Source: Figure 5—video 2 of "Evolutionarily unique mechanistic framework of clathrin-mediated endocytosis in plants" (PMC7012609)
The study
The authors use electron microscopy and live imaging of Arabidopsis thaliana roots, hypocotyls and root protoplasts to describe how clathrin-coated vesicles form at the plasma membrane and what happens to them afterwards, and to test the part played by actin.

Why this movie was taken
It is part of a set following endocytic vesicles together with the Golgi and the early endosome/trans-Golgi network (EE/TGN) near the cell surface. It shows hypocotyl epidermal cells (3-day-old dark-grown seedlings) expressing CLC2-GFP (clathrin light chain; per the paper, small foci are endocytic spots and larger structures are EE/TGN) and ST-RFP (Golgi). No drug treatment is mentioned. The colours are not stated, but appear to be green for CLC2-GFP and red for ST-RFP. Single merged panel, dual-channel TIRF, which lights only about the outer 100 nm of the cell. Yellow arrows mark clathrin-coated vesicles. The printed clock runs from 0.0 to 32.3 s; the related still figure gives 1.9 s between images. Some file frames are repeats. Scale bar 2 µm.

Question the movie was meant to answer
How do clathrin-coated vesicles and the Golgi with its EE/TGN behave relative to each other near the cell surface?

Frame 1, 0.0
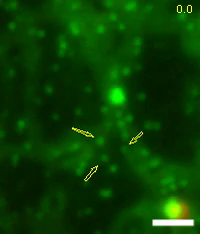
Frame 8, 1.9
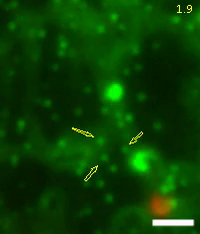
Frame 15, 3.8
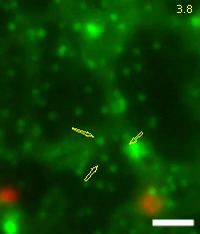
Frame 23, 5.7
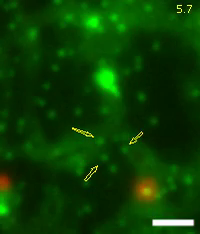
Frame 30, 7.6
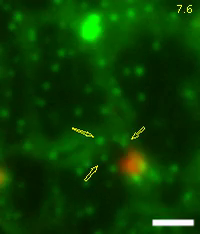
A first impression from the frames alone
A clathrin focus holds still for about 9.5 s, then creeps away with its coat signal on, far from any visible Golgi or EE/TGN. The focus stays in one place from 0.0 to 9.5 s. It then appears about 0.25 µm away at 11.4 s, about 0.15 µm farther on at 13.3 s and about 0.25 µm farther on at 15.2 s. It is at least as bright while moving as before, and it is gone at 17.1 s. Neighbouring foci hold their places, so the membrane did not slide. It remains about 2 µm from the ST-RFP stack, so a nearby Golgi-TGN is not needed to start the movement, and TGN clathrin does not contaminate its signal as it may for the arrowed vesicles. The notes mention only its last small shift. Inference: it may be a released vesicle that kept its coat for at least about 4-6 s, a cleaner case of delayed uncoating than the arrowed trio. It vanishes as a cytoplasmic band passes, which could mean transport out of the TIRF layer or coat loss. Loss of the old coat with a new one assembling next to it could look similar at 1.9 s spacing.

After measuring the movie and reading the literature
Clathrin spot drifts off, its coat still visible
One tiny clathrin spot at a plant cell's surface sat still for 9.5 seconds, then brightened and shifted in steps over the next three images before vanishing, which fits, but does not prove, the slow loss of vesicle coats that this paper already reports.

What cannot be tested comes first. There is no adaptor or scission marker in this movie and images are 1.9 s apart, so release of a vesicle, and even identity of the spot from image to image, are inferred. Everything below concerns one focus in one cell.

Plant cells take up membrane in clathrin-coated vesicles. In animal cells the coat is thought to fall off soon after pinching off; the source paper argues that in Arabidopsis it stays on for seconds. The first reader found an unmarked focus that seemed to show this away from the Golgi.

The observation holds. Among 18 real images the focus stays within 0.04 µm through 9.5 s, then appears 0.31, 0.17 and 0.27 µm farther along, and is not found at 17.1 s. The median shift of other foci is at most 0.1 pixel and the original site is empty. Two corrections matter. The spot brightens, from about 53 to 79-94; the median neighbour does not, though single neighbours vary. And it was not always isolated: bright clathrin bodies lay 0.8-1.2 µm away until 5.7 s, and the stack edge came from 1.56 to 1.36 µm during the move. One event cannot show that a nearby endosome is unnecessary for departure.

The best reading is a released coated vesicle wandering in the cortical cytoplasm. The paper's two-colour example matches: TPLATE falls to background as the spot starts to move and clathrin stays to about 8.5 s. The chief rival is that the old focus ended just as a brighter mobile vesicle arrived. The jump in brightness, frequent endings (50 of 292) and a second mobile spot nearby keep it alive. Only 2 of 19 replaced foci moved on again, so this movie gives no population support. Loss at 17.1 s could be exit from the lit layer, coat loss or capture by the strand.

This is not new. The source describes vesicles that stay in the cytosol and lose adaptor before clathrin, with Figure 6A, its video and a model. This very focus is visible, unmarked, in Figure 5A. PMC8691179 counted 258 departure traces in hypocotyl cells, essentially the test the reader proposed.

The loose end is brightening at departure. The measurements are mixed: another focus and Video 2 show rises, but Figure 6-video 2 first falls and then scatters, and one focus here nearly doubles without moving. With display-scaled data it is at most a weak lead.

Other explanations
1. Replacement: the old focus ended and a different, brighter mobile coated vesicle arrived beside it. FOR: the brightness jump; established foci often end (50 of 292 spot-steps); a nearby mobile spot (amplitude 87 at 7.6 s, 52 at 9.5 s, near (137,70), about 1.55 µm away) is gone at 11.4 s. AGAINST: an ending and a new spot within 0.31 µm must coincide; a new spot lies within 8 px of a random place in 7.2% of steps, though this null is not matched to local spot density. About 18%.
2. New pits appearing one after another at neighbouring sites. FOR: cannot be excluded at 1.9 s; 17 of 19 replaced foci did not go on to move by 2.5-8 px. AGAINST: needs three consecutive full-brightness appearances, each with a loss. About 5%.
3. A still-attached coated pit dragged sideways. FOR: no scission marker. AGAINST: sharp change from jitter within 0.04 µm to 0.17-0.31 µm steps, and a turning path. About 6%.
4. Drift, repeated frames, display gain or TGN bleed-through: disfavoured by neighbours, frame differences and local background. About 1%.

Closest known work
Nearest apart from the source: PMC8691179 (opened). Hypocotyl cells with TPLATE-GFP and CLC2-TagRFP, 258 departure traces from 14 cells: lateral movement of CCVs after leaving the membrane, TPLATE mostly leaving before CLC2, about 28% ending together. Same cell type and kind of event, and essentially the adaptor test the reader proposed; differs in spinning disk, room temperature and cooled samples, and adaptor present.
PMC7012609 (opened, source): same phenomenon with adaptor marker (N = 19 in the legend, 18/20 in the text); differs only in that this focus is not pointed out.
LEFT AS NEW: nothing about coat retention or movement; only an untested hint of brightening at departure.
PMC11112126 (opened): CLC2 disappearance taken as vesicle departure; no motion analysis in the passages read.
PMC5401915 (opened): TIRF methods; nothing on moving coated vesicles in the passages read.

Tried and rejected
Drift, duplicated frames and gain change. Two spots at once with the old site still occupied. Automated search: 290 spot-steps of foci still for at least 4 images, 19 vanish with a new neighbour within 8 px, 2 of those 19 shift again by 2.5-8 px; no rate or significance can be given for moving coated vesicles, and the random-place null (7.2%) is not density-matched. A first attempt on Figure 6-video 2 picked up yellow lettering; the corrected detection misses the 2.0 s point. Figure 4-video 2, Figure 6-video 1 and Video 1 were not tracked.

